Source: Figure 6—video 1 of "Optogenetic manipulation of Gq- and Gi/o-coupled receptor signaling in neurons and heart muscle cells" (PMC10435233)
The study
The authors express light-activated, G-protein-coupled bistable rhodopsins in zebrafish larvae, in hindbrain neurons or heart muscle cells, and test what light stimulation does.

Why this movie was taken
It tests whether Gi/o signalling is involved in what light does to hearts expressing PufTMT, a Gi/o-coupled pufferfish opsin. Agarose-embedded 4-dpf larvae express PufTMT in cardiomyocytes (myl7:GAL4FF; UAS line). The heart area gets 470 nm light for 1 s (0.5 mW/mm²) in each trial; a blue circle marks the light. Left: control larva; right: larva given pertussis toxin (PTX, a Gαi inhibitor; 0.2 µg/mL, 3 min) between trials 3 and 4, then re-embedded. Trial 1 (before treatment) is shown first, then trial 4 (after). Heartbeat experiments were filmed with an infrared camera at 67 fps; the grey level is not described as a fluorescent reporter. The printed clock runs from negative values; it apparently restarts for trial 4. No scale is given.

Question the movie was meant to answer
How does the heartbeat behave around the light pulse, and does this differ between control and PTX-treated larvae and between trials?

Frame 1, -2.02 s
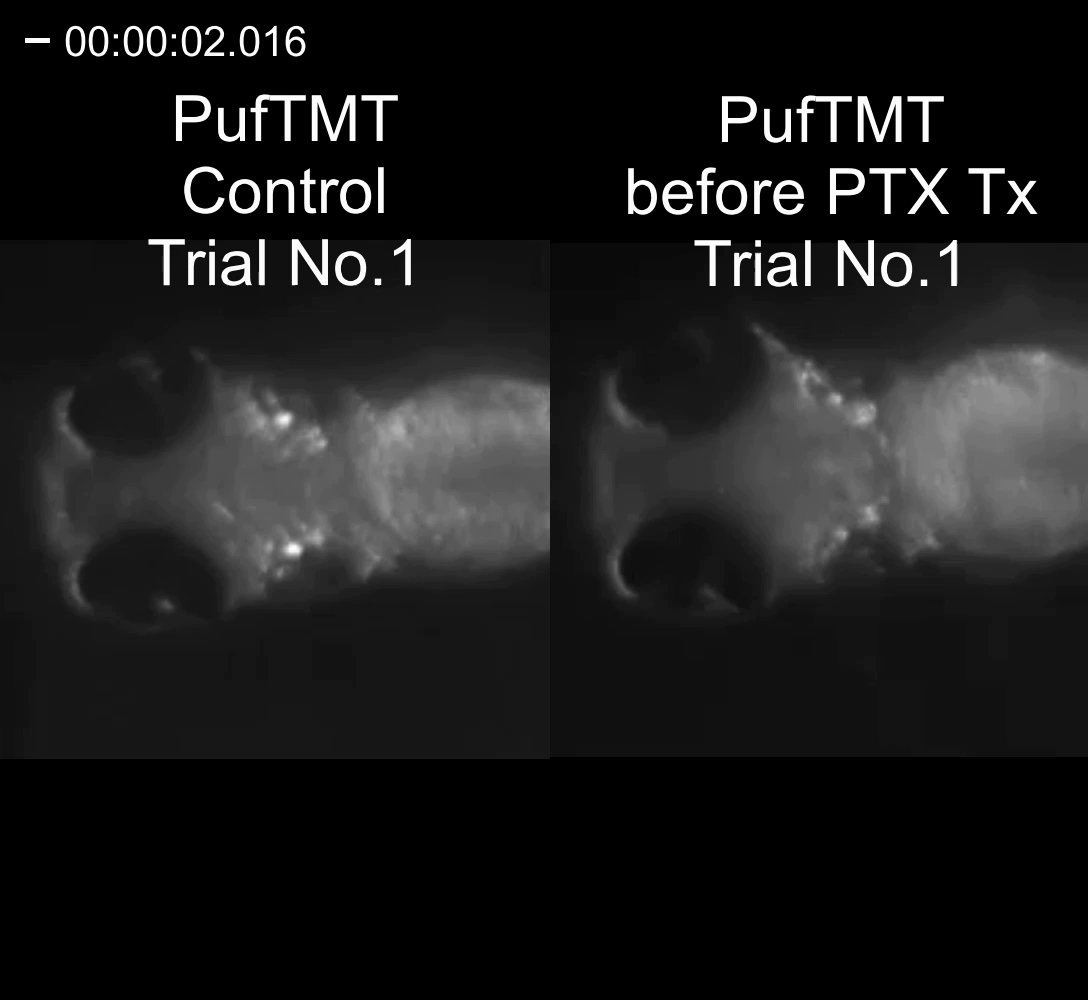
Each larva is a 4-day-old zebrafish whose heart, an atrium feeding a ventricle, lies under the throat between the head and the yolk. At this age, pacemaker cells near the venous inflow depolarise spontaneously, and the excitation spreads through atrium and then ventricle, normally at about two to three beats per second.

The cardiomyocytes here also carry PufTMT, so blue light should act somewhat as acetylcholine does at muscarinic M2 receptors. Activated Gi/o releases Gβγ, which can open GIRK potassium channels and hyperpolarise the cells, while Gαi lowers cAMP. Either effect could slow or stop the beat. Pertussis toxin ADP-ribosylates Gαi/o and uncouples it from the receptor, so it should weaken the response if this pathway is responsible.

Both larvae are now in the same unstimulated state: the clock reads about 2 s before zero, no light marker is present, and the larva on the right has not yet received toxin. The dark pigmented eyes, the reflective patches behind them (probably iridophores) and the pale yolk-bearing trunk frame the heart region, but the chambers are not clearly outlined in this reflected infrared view. A single frame cannot show rhythm, so the baseline beat must be read from tissue movement in the frames that follow.

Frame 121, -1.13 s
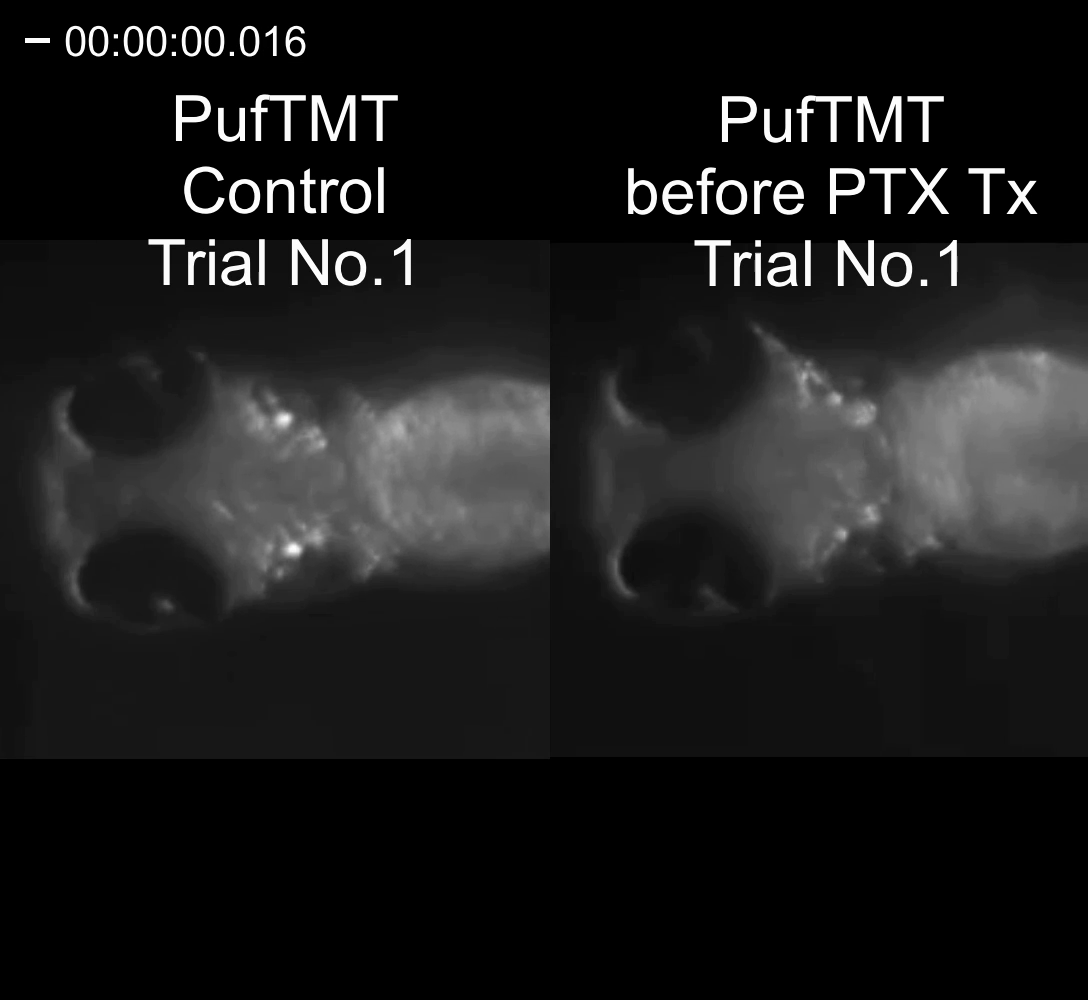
Both hearts beat steadily at their own pace up to the edge of the stimulus; the printed clock now reads 16 ms before zero, so about 2 s of unstimulated baseline has passed. The throat tissue just ahead of the yolk shifts out and back once per beat while the eyes stay in place: about every 0.38 s in the control (roughly 2.6 beats per second) and every 0.43 s in the larva on the right (roughly 2.3 per second). The control's excursions are smaller, probably because its pose and lighting show less of the heart, yet they are just as regular. Local, rhythmic, reversible movement in a still body fits chambers filling and emptying beneath the skin and not a body twitch or drift.

No light marker has appeared, so PufTMT is probably still mostly in its inactive dark state, leaving the pacemaker to set the rhythm. Carrying the opsin has not by itself stopped or grossly slowed either heart, since both rates fall in the range expected at this age. The small difference between the two could be ordinary variation between larvae. A pause of more than about half a second would now stand out as abnormal in either heart.

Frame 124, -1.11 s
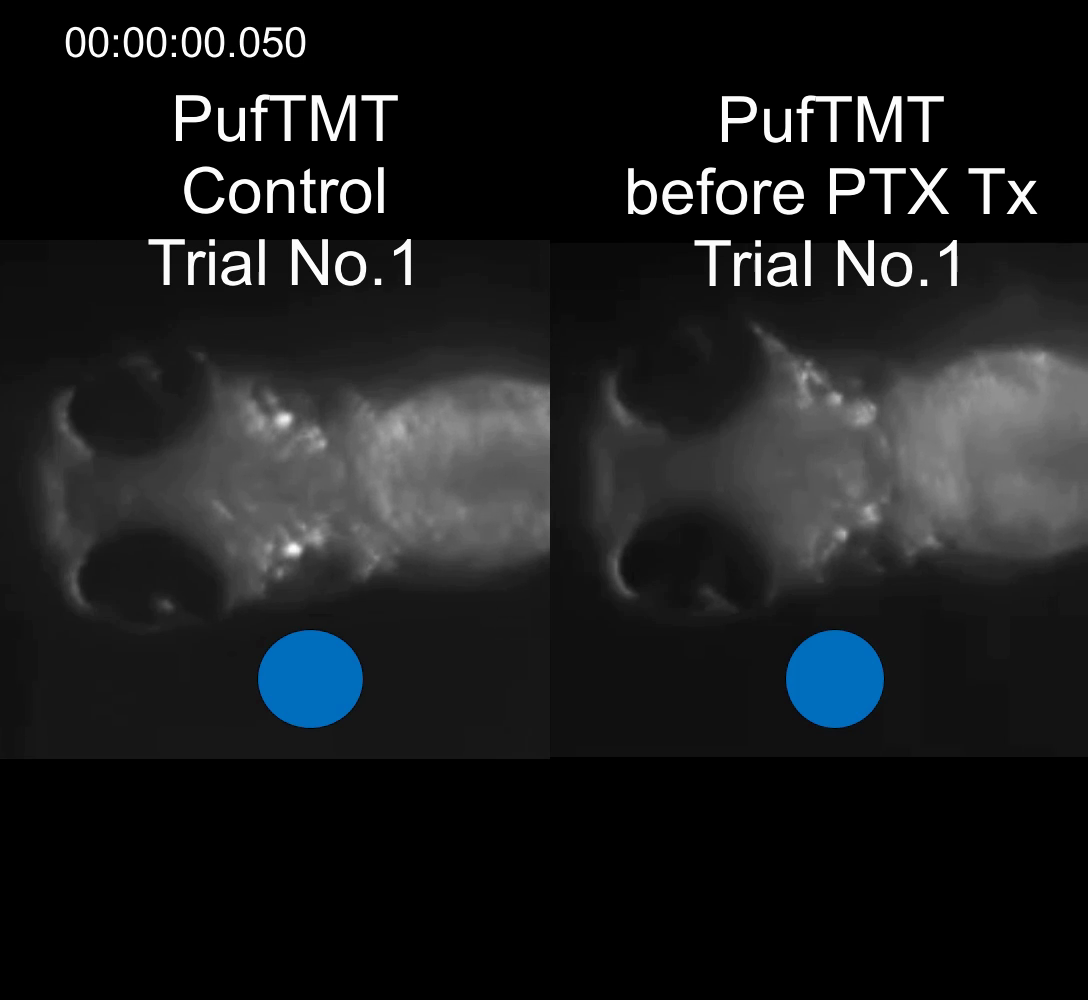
Blue light has just begun reaching both hearts, so PufTMT in the cardiomyocytes should now be switching to its active state. The stimulus marker has appeared and the clock has moved from 16 ms before zero to 50 ms after it. The light catches the two hearts at different points of the beat: the control has just entered a new cycle, while the larva on the right is between one cycle and the next. These 66 ms are only a fraction of a normal beat, so they cannot show an effect.

A lag would also be expected. Light isomerises the opsin's retinal almost at once, but the receptor must then activate many Gi/o proteins before enough Gβγ is free to open GIRK channels. In other cardiac cells, muscarinic GIRK currents typically develop over some hundreds of milliseconds, and a fall in cAMP acts more slowly. Any contraction already under way would probably finish. The larva on the right is still untreated, so both hearts should have intact Gi/o coupling in this trial.

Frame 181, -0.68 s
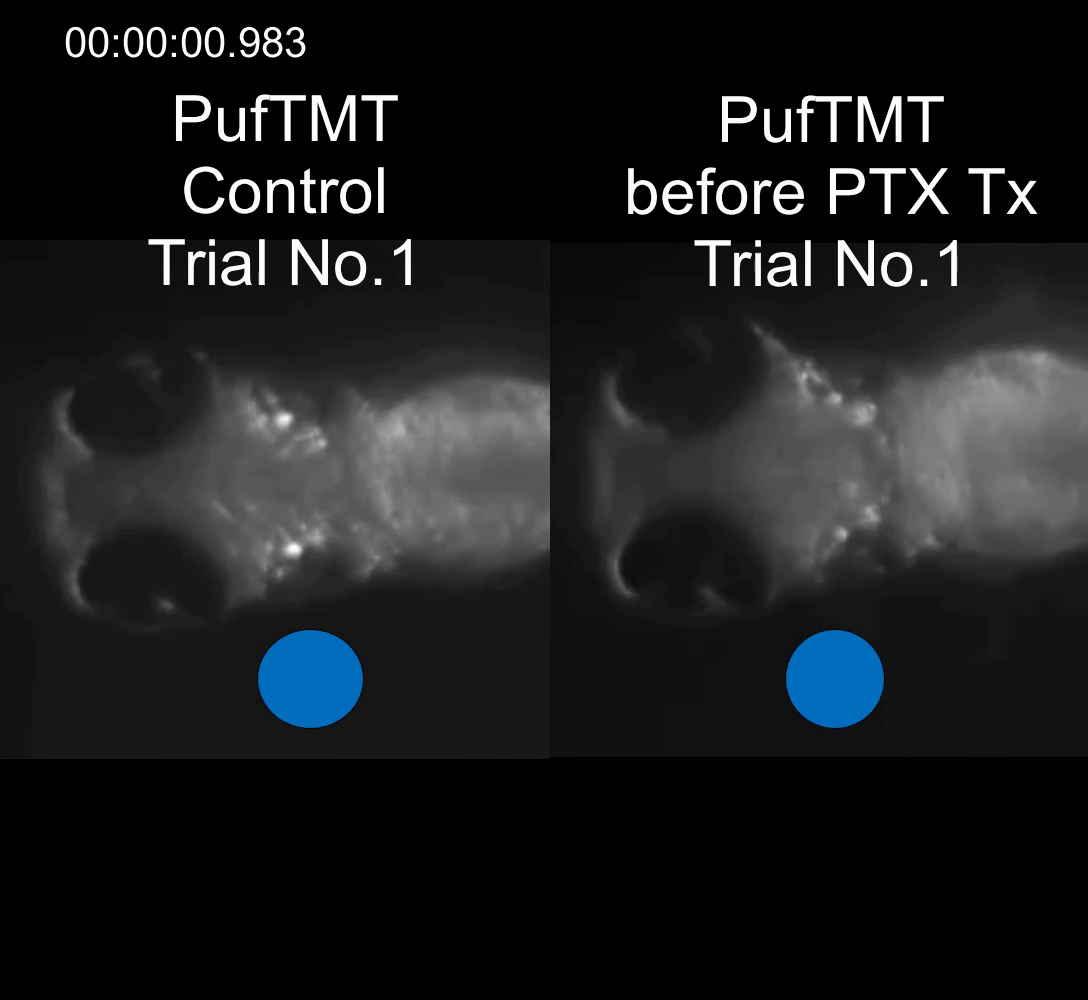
Light stops both hearts within about 0.4 s, well before the one-second pulse ends. The control completes the cycle that was under way at light onset and is still from about 0.35 s. The still untreated larva on the right makes one more full cycle, peaking near 0.2 s, and is still from about 0.4 s. No further beat follows in either by 983 ms, although at their baseline rates each heart should have beaten at least once more. Both hearts stop abruptly, without a run of progressively longer intervals.

PufTMT has therefore probably activated enough Gi/o within one beat for Gβγ to open GIRK channels and hold pacemaker cells away from threshold. So fast an onset favours this direct route over a fall in cAMP, which usually needs longer. In mouse stem-cell-derived cardiomyocytes, a light-activated Gi-coupled opsin also stopped beating almost at once, and blocking GIRK removed most of the effect (PMC8721037). The membrane potential is not reported here, so the channel step is inferred.

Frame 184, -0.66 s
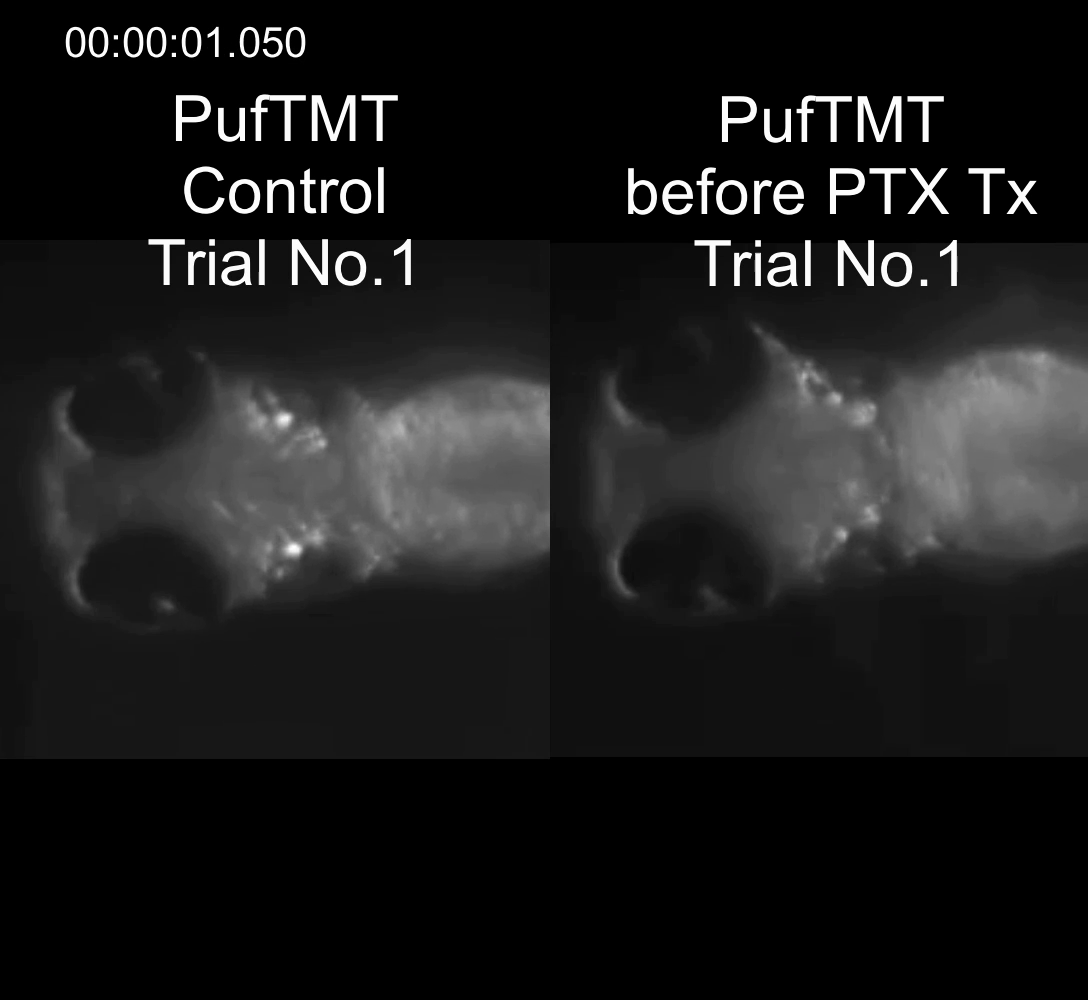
Two already silent hearts have just passed from light into darkness: the marker is gone by 1.016 s, matching a one-second pulse. The throat tissue over each heart shows no beat from 0.983 to 1.050 s. This extends a stillness that began about 0.6 s earlier and is already longer than a normal beat cycle, so switching the light off has not released the heart at once.

The end of the light need not end the signal. A bistable opsin keeps its retinal after activation, so some PufTMT probably remains active and continues to turn on Gi/o. Even once the receptor is silenced, for instance by phosphorylation and arrestin binding, Gα must hydrolyse its GTP and recapture Gβγ before GIRK channels close, and cAMP must recover. The infrared used for filming should barely excite the opsin, so it is unlikely to sustain or reverse this state. How long each heart takes to beat again will be the real measure.

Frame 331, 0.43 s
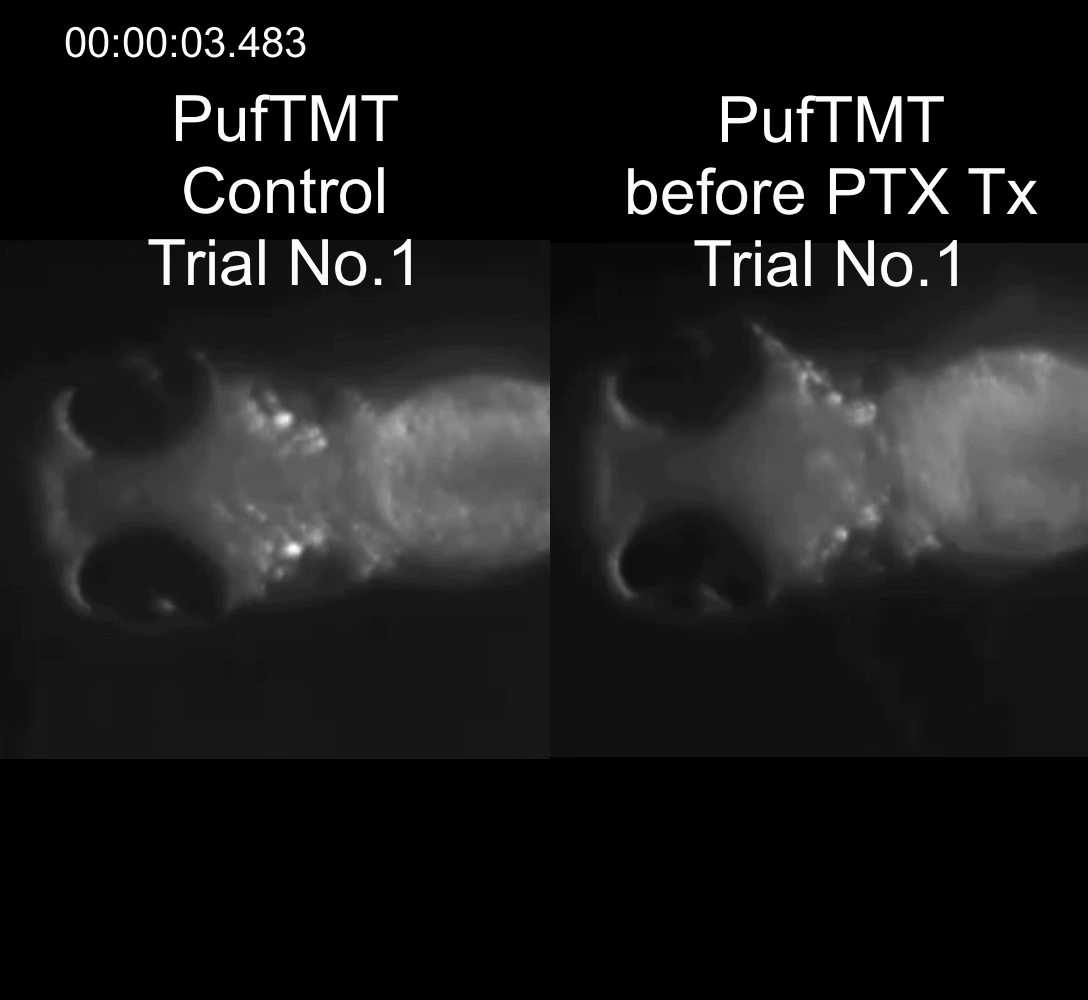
Both hearts remain arrested for the first 2.5 s of darkness: neither makes a single beat from 1.05 to 3.483 s, an interval in which the control should have beaten about six times and the larva on the right between five and six. Movement at the beat rhythm has fallen to the level of the yolk, which does not beat, in both larvae.

The arrested heart on the right is not frozen. A pale area over it, near the midline, slowly brightens from about 1.2 s onward. This is gradual and does not reverse, unlike a beat. It is probably a relaxed chamber filling passively with venous blood and pressing toward the skin, though a slow change in muscle tone could look the same. The small step in the picture near 2.25 s affects the eyes too and comes from compression, so it is not a last weak beat.

A pause already longer than the pulse would fit PufTMT remaining active in the dark and Gβγ holding GIRK channels open, so that pacemaker cells stay hyperpolarised.

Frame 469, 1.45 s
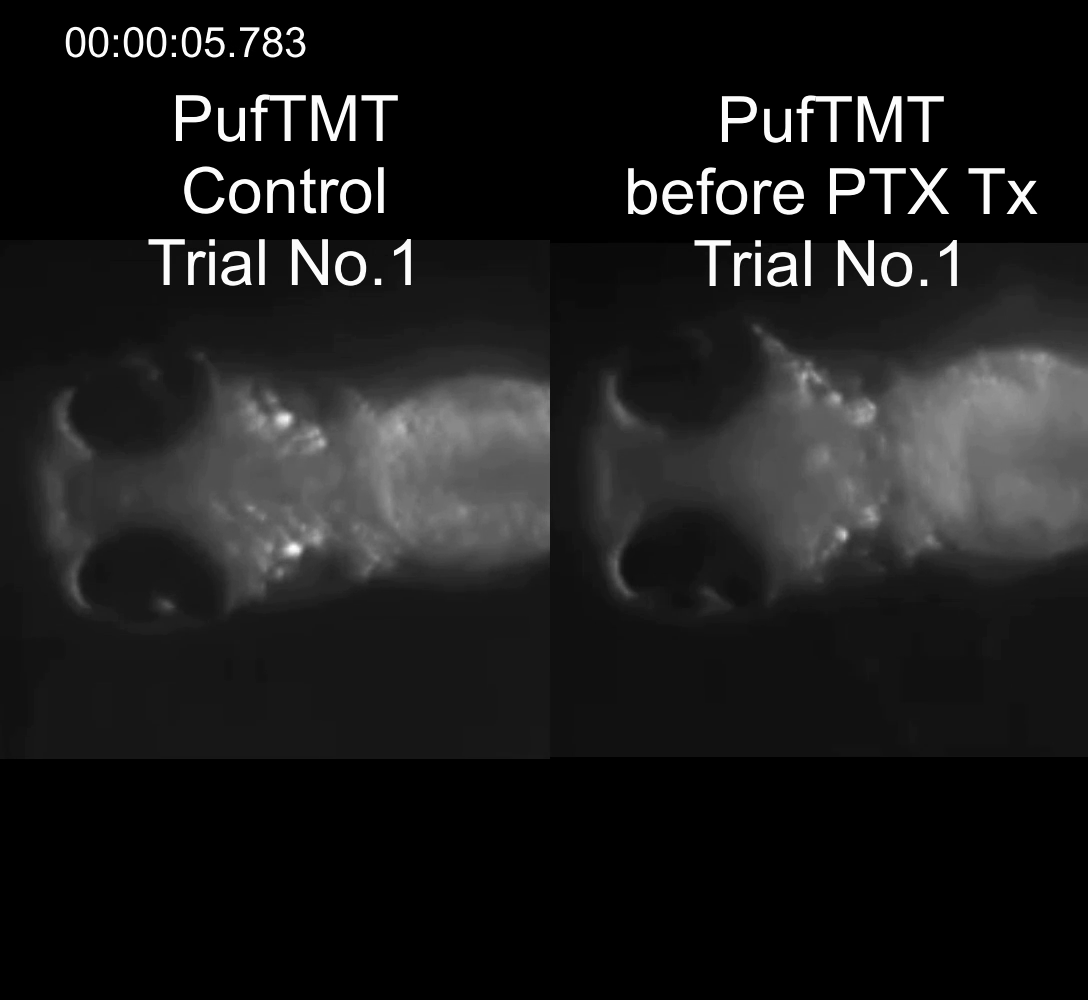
Both hearts are still arrested, now nearly 4.8 s after the light ended. Neither shows one beat between 3.483 and 5.783 s, although at their earlier rates about five or six would have fitted. The control's beat was smaller but plainly rhythmic before the light, so its silence now is as telling as that of the larva on the right.

The pale area over the heart on the right keeps brightening slowly until about 5 s and then levels off. A relaxed chamber that is filling and approaching its limit would behave this way, although blood is not labelled and the chamber wall is not outlined.

A pause several times longer than the pulse suggests persistent Gi/o signalling, probably from PufTMT still active in the dark with GIRK channels open, although the movie cannot separate this from slow cAMP recovery. At this age, larvae can tolerate such a pause because oxygen diffuses through the skin.

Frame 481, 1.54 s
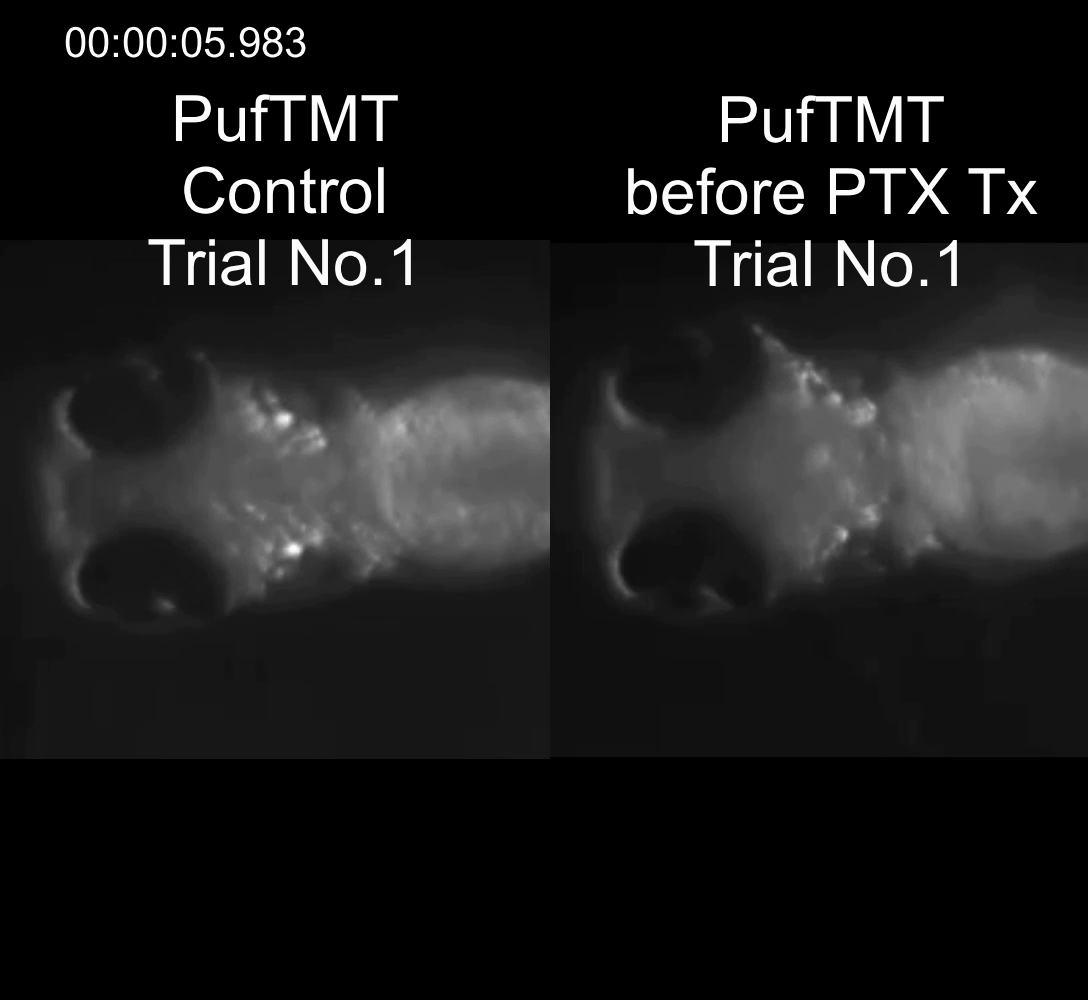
Both hearts still show no beat, about 5 s after the light ended. From 5.783 to 5.983 s on the clock, the tissue over each heart holds nearly the same pattern, including the pale area near the midline in the still untreated larva on the right.

These 200 ms cover only about half a normal beat cycle, so taken alone they could be the rest between two beats. They follow more than 5 s without a single cycle in either larva, however, so they simply extend the arrest. The pale area has not collapsed, as would be expected if a contraction had emptied the filled chamber beneath it.

Gi/o signalling has probably not yet decayed enough for the pacemaker cells to reach threshold.

